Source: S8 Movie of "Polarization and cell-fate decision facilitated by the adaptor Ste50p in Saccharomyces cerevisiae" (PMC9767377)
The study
The authors use single-cell time-lapse microscopy of budding yeast (Saccharomyces cerevisiae) to ask where the adaptor protein Ste50p is, and how much of it there is, when cells are exposed to mating pheromone. Pheromone can make yeast arrest the cell cycle and grow a mating projection, called a shmoo, although not every cell responds.

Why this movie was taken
It is one of three movies (S7 to S9) following individual cells that express GFP-tagged Ste50p and are treated with 2 µM α-factor. The strain is probably ste50Δ bar1Δ carrying Ste50-GFP on a low-copy plasmid under its natural promoter, as described for the study's other experiments. Left panel: Ste50p-GFP fluorescence in greyscale, brighter meaning more Ste50p. Right panel: DIC image of the same field, showing cell shape. The study describes imaging every 10 min for 8 to 12 h; the interval for this 33-frame clip is not given separately, and no clock or scale bar is visible in the frames supplied.

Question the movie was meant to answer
How does the distribution of Ste50p in a cell relate, over time, to any change in the cell's shape?

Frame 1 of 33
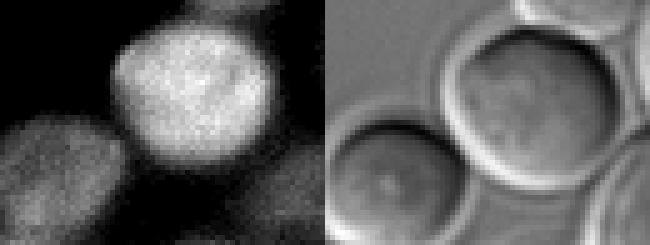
These budding yeast cells carry GFP-tagged Ste50p, an adaptor that helps turn a pheromone signal into a mating response. From other work, α-factor binds the receptor Ste2 and frees Gβγ, which recruits the scaffold Ste5 and the kinase Ste20 to the membrane, where Ste20 activates the MAPK cascade Ste11–Ste7–Fus3/Kss1. Ste50p binds Ste11 through its SAM domain, and its RA domain helps bring that kinase to Cdc42 and the membrane. The cascade arrests the cell in G1, while polarised Cdc42 directs actin and secretion into a shmoo. If the strain is bar1Δ, it cannot degrade α-factor, so the stimulus should persist. The experiment asks whether Ste50p gathers at a growth site, and whether it does so before or after the cell changes shape.

At this point the central cell shows no established polarity: it is broadly rounded, with no bud or projection, and Ste50p fills most of its interior with no distinct cortical patch. A slight shoulder on one side, with signal reaching its edge, could be an early growth site, an old bud site or just an uneven outline. Its neighbours hold much less Ste50p, probably reflecting plasmid copy number, though focus could contribute.

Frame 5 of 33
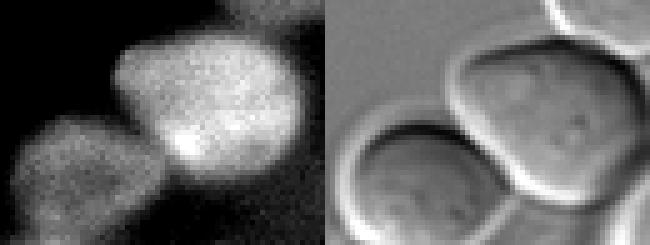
The central cell has polarised its growth: the shoulder seen at the start has lengthened into a blunt projection, clear by frame 3 and longer by frame 5, so it was most likely an early growth site. The shape fits a young shmoo, probably built by Cdc42-directed actin cables delivering membrane and wall material there; without a nuclear or septin marker, an elongated bud is not fully excluded.

Ste50p visits this site early but does not stay. In frame 2, before the projection is clear, it forms a thin, faint crescent along the shoulder's edge, slightly brighter than the cytoplasm just behind. The crescent is absent in frame 3; a small, sharper spot sits at the tip in frame 4 and is gone by frame 5. Repeated return to the growth site favours brief recruitment over random fluctuation, though the crescent is weak. A larger Ste50p patch builds up from frame 3 to 5 in the cell body, away from the projection and near the adjoining neighbour. The outline does not bulge there, so cytoplasm displaced by vacuoles may explain it better than a second polarity site.

The dimmer neighbour shows its own Ste50p patch in frame 2, almost twice as bright as the cytoplasm beside it, where it meets the central cell; the patch then disperses and the neighbour tapers toward that contact, possibly polarising too.

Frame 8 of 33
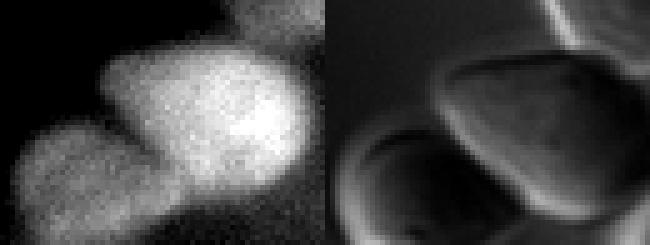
The central cell keeps growing along the axis it had already chosen: it lengthens steadily, by more than a tenth over these frames and no slower than before, and the projection narrows toward the tip, as expected if polarised secretion stays focused there. Ste50p forms no lasting cap on it, with at most a faint tip spot in frame 7. The projection stays dimmer than the body, partly because it is thinner, so growth is continuing without a visible lasting build-up of Ste50p at the tip.

Inside the body, Ste50p redistributes from frame to frame. The patch beside the neighbour is gone in frame 6, when signal concentrates on the side away from the projection, returns in frame 7, and gives way by frame 8 to a broad bright region at the rear. With no bulge at either place, shifting cytoplasm around vacuoles seems likelier than a second growth site, though a wandering polarity patch remains possible. The body also brightens overall, which could mean that Ste50p is accumulating, or a change in focus.

The dimmer neighbour now extends its tapered end along the contact, strengthening the case that it is polarising too.

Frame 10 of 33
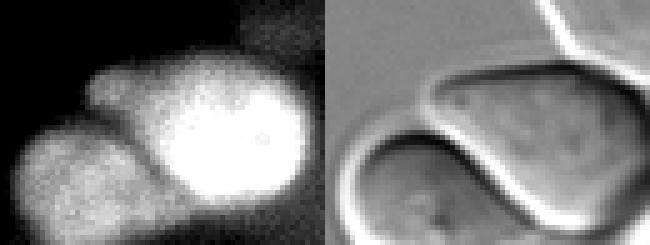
The central cell is still extending its projection, and Ste50p becomes enriched at the tip again, more broadly than in the earlier fleeting crescent and spot. A small spot sits at the very end in frame 9, and by frame 10 the signal forms a rounded knob, slightly brighter than the stretch just behind it. The DIC outline tapers smoothly with no matching neck, so the knob probably reflects Ste50p distribution inside the projection: recruitment to the Cdc42-rich tip with Ste11, or cytoplasm separated by an organelle that excludes it. Ste50p has now appeared at this site both at the start of outgrowth and during extension, which fits repeated recruitment to an active growth site but does not show that it drives growth.

The body still holds most of the Ste50p. A dark hole within it in frame 9 fits a vacuole, supporting displaced cytoplasm as the source of the patches. The body and neighbour brighten sharply in frame 10 while the upper cell dims, so a focus shift probably contributes, and new synthesis cannot be inferred from that jump.

The neighbour has also changed shape. Round at the start, it now tapers to a long point that has slid well along the central cell's flank, so it is probably polarising along the contact, although squeezing between cells could add to the taper.

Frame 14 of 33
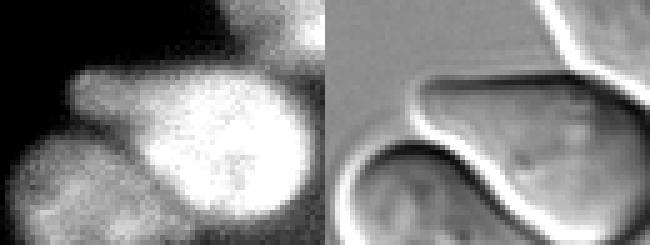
The central cell keeps building its shmoo along the same axis. The cell lengthens modestly, by about a tenth, and a concave lower flank now separates the projection from the rounded body in DIC, giving a pear shape. This fits secretion that stays focused on one Cdc42 site and, with no second outgrowth visible, continued commitment to that site. The concave flank follows the neighbour's rounded side, so contact probably helps to shape it.

Ste50p does not hold the tip knob. In frame 11 its signal runs continuously from body to tip; a small bright end returns in frame 12, and by frame 14 Ste50p fills the projection rather evenly, with at most a slightly brighter end. Brief recruitment or shifting cytoplasm could explain this, and growth does not need a constant knob. Saturated signal in the body hides changes there.

The upper cell recovers in frame 11 from its one-frame dimming, continuing a rise under way since early in the clip, and stays bright. The lower neighbour is dimmer than in frame 10 but brighter than in its first frames. Accumulation of Ste50p is likely in both, but cell movement or focus could also contribute.

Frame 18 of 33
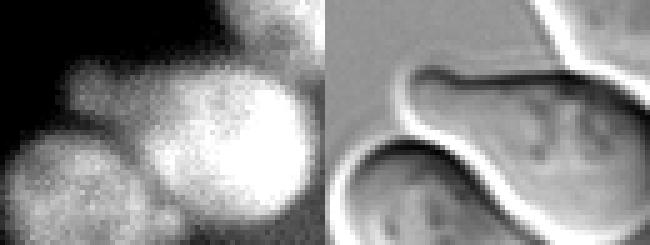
The shmoo tip is changing how it grows: it still advances slightly until about frame 17, but now rounds and turns slightly away from the lower neighbour. A shallow notch appears behind it on the upper flank in DIC from frame 15 and deepens through frame 18. The polarity site has probably shifted a little within the tip; in other work, yeast polarity sites relocate during the pheromone response (PMC10569529).

Ste50p brightens on that same upper side of the tip in frame 15 and forms a small cap in frame 16, as the swelling develops, then fades: by frame 18 the tip's edge is about a third dimmer than in frame 17, just as its advance ends. This is a close match between Ste50p and local shape change, and it favours brief recruitment to the growth site, though the timing is too close to say which leads and the thin tip may have left focus.

In the body, Ste50p signal falls at the front and stays strongest at the rear. Dilution, turnover, vacuole movement or focus could contribute; the lower neighbour does not dim, arguing against general bleaching. In frames 17–18 that neighbour shows a small bright Ste50p lobe at its tapered end, set off by a dimmer stretch, much like the central cell's earlier tip knob, so it is probably the end of its own projection.

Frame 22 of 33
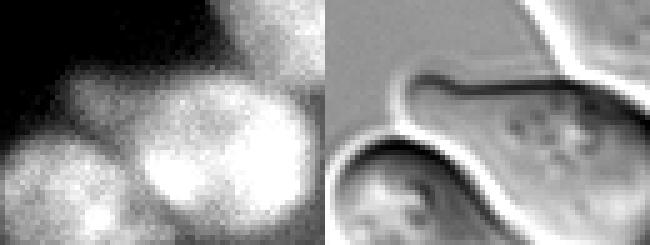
The central cell's shmoo has nearly stopped changing shape: its length, the rounded tip and the notch behind it stay much the same in DIC through frame 22. Polarised growth has probably slowed, or any insertion at the tip is too small to see. Ste50p still forms a faint knob there in frame 19, then stays diffuse, and the tip's outer edge remains about a third dimmer than during growth. The cell therefore keeps its projection without lasting Ste50p enrichment at the tip. That fits a link with active growth but does not prove one, since a focus change could also dim the thin tip.

Inside the body, Ste50p moves from a mostly rear position to a front patch in frame 20, then a band in frame 21 that resolves into a bright patch beside the lower neighbour. The outline does not bulge there, and organelles rearrange in DIC near the dimmer zone, favouring displaced cytoplasm.

The neighbour gains a bright internal focus in frames 21–22. The small Ste50p lobe at its tapered end remains in frame 20 and is less distinct by frame 22, partly at the limit of view. It does not clearly grow, so this neighbour's projection may be stalling too.

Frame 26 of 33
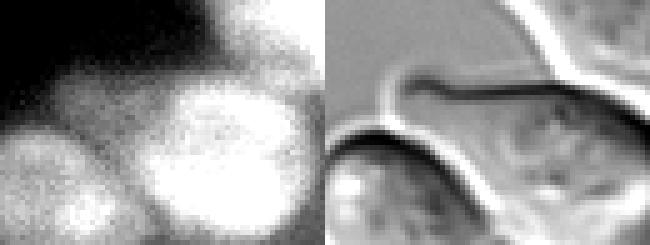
The central cell holds its shmoo without measurable growth: the projection keeps its length, rounded tip and shallow notch through frame 26. The tip's small advance is matched by the junction with the upper cell, so the cells are shifting together, probably as the crowded group moves. This strengthens the case that polarised growth has stalled, although a G1 arrest cannot be read from shape alone. Ste50p stays dim and diffuse in the projection, with no cap or knob, so the finished shape needs no visible Ste50p enrichment.

In the body, the patch beside the lower neighbour dissolves into nearly even signal in frame 23, then Ste50p concentrates toward the lower side. Its dimmer zones in frames 24 and 26 overlie rounded organelles in DIC, the best support yet for vacuoles displacing Ste50p-containing cytoplasm. The upper cell shows a similar dark hole in frame 25. The neighbour's bright focus vanishes in frame 24 and returns, so it is not a stable site.

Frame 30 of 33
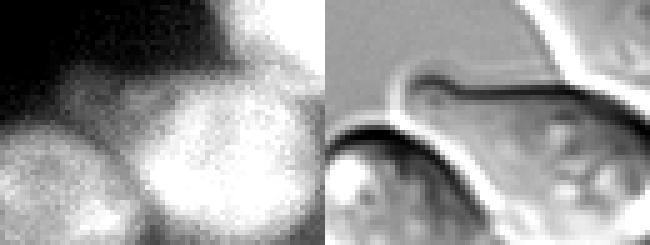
The central cell keeps its finished shmoo without measurable extension, while its interior stays active. The tip's small displacement again matches the movement of the junction with the upper cell, and its rounded end and notch keep their shape. DIC-visible organelles in the body rearrange in every frame, so stalled growth does not mean a static or dead cell.

Ste50p forms a faint knob at the tip in frames 27–29, set off from the body by a dimmer stretch, then becomes more diffuse by frame 30. With no accompanying bulge, this weakens the link I drew between tip enrichment and active growth; weak residual recruitment or a pocket of cytoplasm could both produce it.

In the body, Ste50p stays strongest along the lower side around a dimmer upper-central zone, a steadier pattern than the earlier patches. A large vacuole probably excludes it there, although the shifting DIC texture does not outline one clearly. The lower neighbour's focus fades in frame 29 and returns, so it remains transient.

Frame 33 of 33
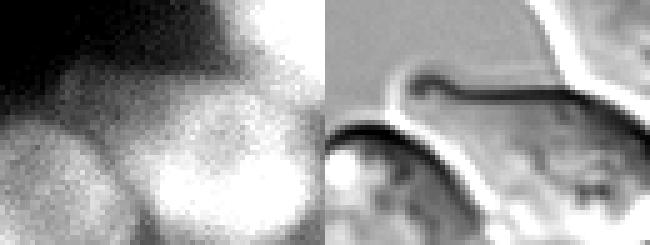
The central cell ends the clip as a stalled shmoo: its projection keeps its length, blunt tip and notch, with no new bud or second projection. The sharper DIC curl inside the tip by frame 33 lacks a matching outward bulge, so it is probably internal rearrangement or focus rather than growth.

Ste50p stays dim in the projection, with only a faint end spot in frame 32, and the tip now holds about half the signal it had while it was extending. In the body it forms a bright crescent along the lower side, beneath a rounded dim zone visible in frames 31–33. An organelle probably excludes it there; I favoured a vacuole, but without a marker the nucleus is also possible. The front and upper body dim, while the neighbour's focus disperses.

Overall, Ste50p visited the growth site briefly and repeatedly: a faint crescent at the shoulder before the projection was clear, then spots, knobs and a cap while the cell was lengthening. Signal at the tip fell as growth ended, so lasting visible accumulation was not needed to keep the shape. The late faint knob shows that the link is not strict. Growth may have begun before frame 1, and weak recruitment or defocus could mislead, so Ste50p's role in starting it remains open.

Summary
Pheromone signalling turns a receptor signal into MAPK activity and Cdc42-directed growth; Ste50p links the kinase Ste11 to that pathway (PMC8533825). In frame 1 the central cell is rounded, with a slight shoulder and Ste50p throughout its interior. In frame 2 a faint Ste50p crescent lines the shoulder, which becomes a clear projection by frame 3 (about 20 min if frames are 10 min apart, which is not confirmed). The cell lengthens steadily along one axis, by about half between frames 3 and 17 (about 20–160 min), into a pear-shaped shmoo. In frames 15–18 (about 140–170 min) the tip rounds and turns slightly and a notch forms behind it, probably as the polarity site shifts. From about frame 18 to 33 (170–320 min) the projection hardly changes while organelles in the body keep moving.

Ste50p appears at the tip only briefly, in several episodes, mostly during growth. Most signal stays in the body, where its patches change and end as a crescent beside a dim zone, probably where an organelle excludes it. The lower neighbour also tapers along the contact. No new bud appears, but G1 arrest is not measured.

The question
The movie answers it partly. Ste50p is at the growth site as outgrowth becomes visible: a weak crescent in frame 2 and a spot in frame 4, then a spot and knob in frames 9–10 and a cap in frames 15–16 as the tip swells. The tip's outer edge then dims by about a third between frames 17 and 18, as lengthening ends, and the tip finishes at about half its growing level. Ste50p therefore associates with growth and leaves the mature shmoo. One companion movie, S9, likewise shows a tip knob that fades later, and S7 shows tip spots during outgrowth. The link is loose: the projection lengthens by frame 14 with nearly even Ste50p, and a faint knob returns in frames 27–29 without growth. Which comes first is unresolved, because the shoulder was already present in frame 1; the thin tip may also leave focus, and correlation cannot show that Ste50p causes growth.

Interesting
1. Growth stalls at about frames 17–18 with no second projection, as tip Ste50p falls. The cell may have adapted to pheromone, reached a mechanical limit or been hindered by crowding. The stall is fairly certain; its cause is not. Image a Cdc42-GTP reporter and a Fus3 activity reporter in isolated cells with pheromone continuously supplied.

2. Ste50p's shifting body patches and late crescent border dim zones, some over DIC-visible organelles. Vacuoles or the nucleus probably displace it, rather than Ste50p gathering at new polarity sites; confidence is moderate. Image Ste50p-GFP with vacuole and nuclear markers, plus free cytosolic red protein as a volume control, which would also test the tip knobs.

3. Ste50p signal rises in the visible parts of all three cells from about frame 4; the lower neighbour's roughly doubles by frame 22. That dim neighbour shows a contact patch in frame 2, then tapers and carries a Ste50p lobe at its end, so low Ste50p probably does not prevent polarisation. The bright upper cell's visible part shows no projection. Confidence is low: cells are partly out of view and focus may vary. Compare Ste50p concentration with a pheromone-response reporter across many whole cells, using genomic and plasmid expression.

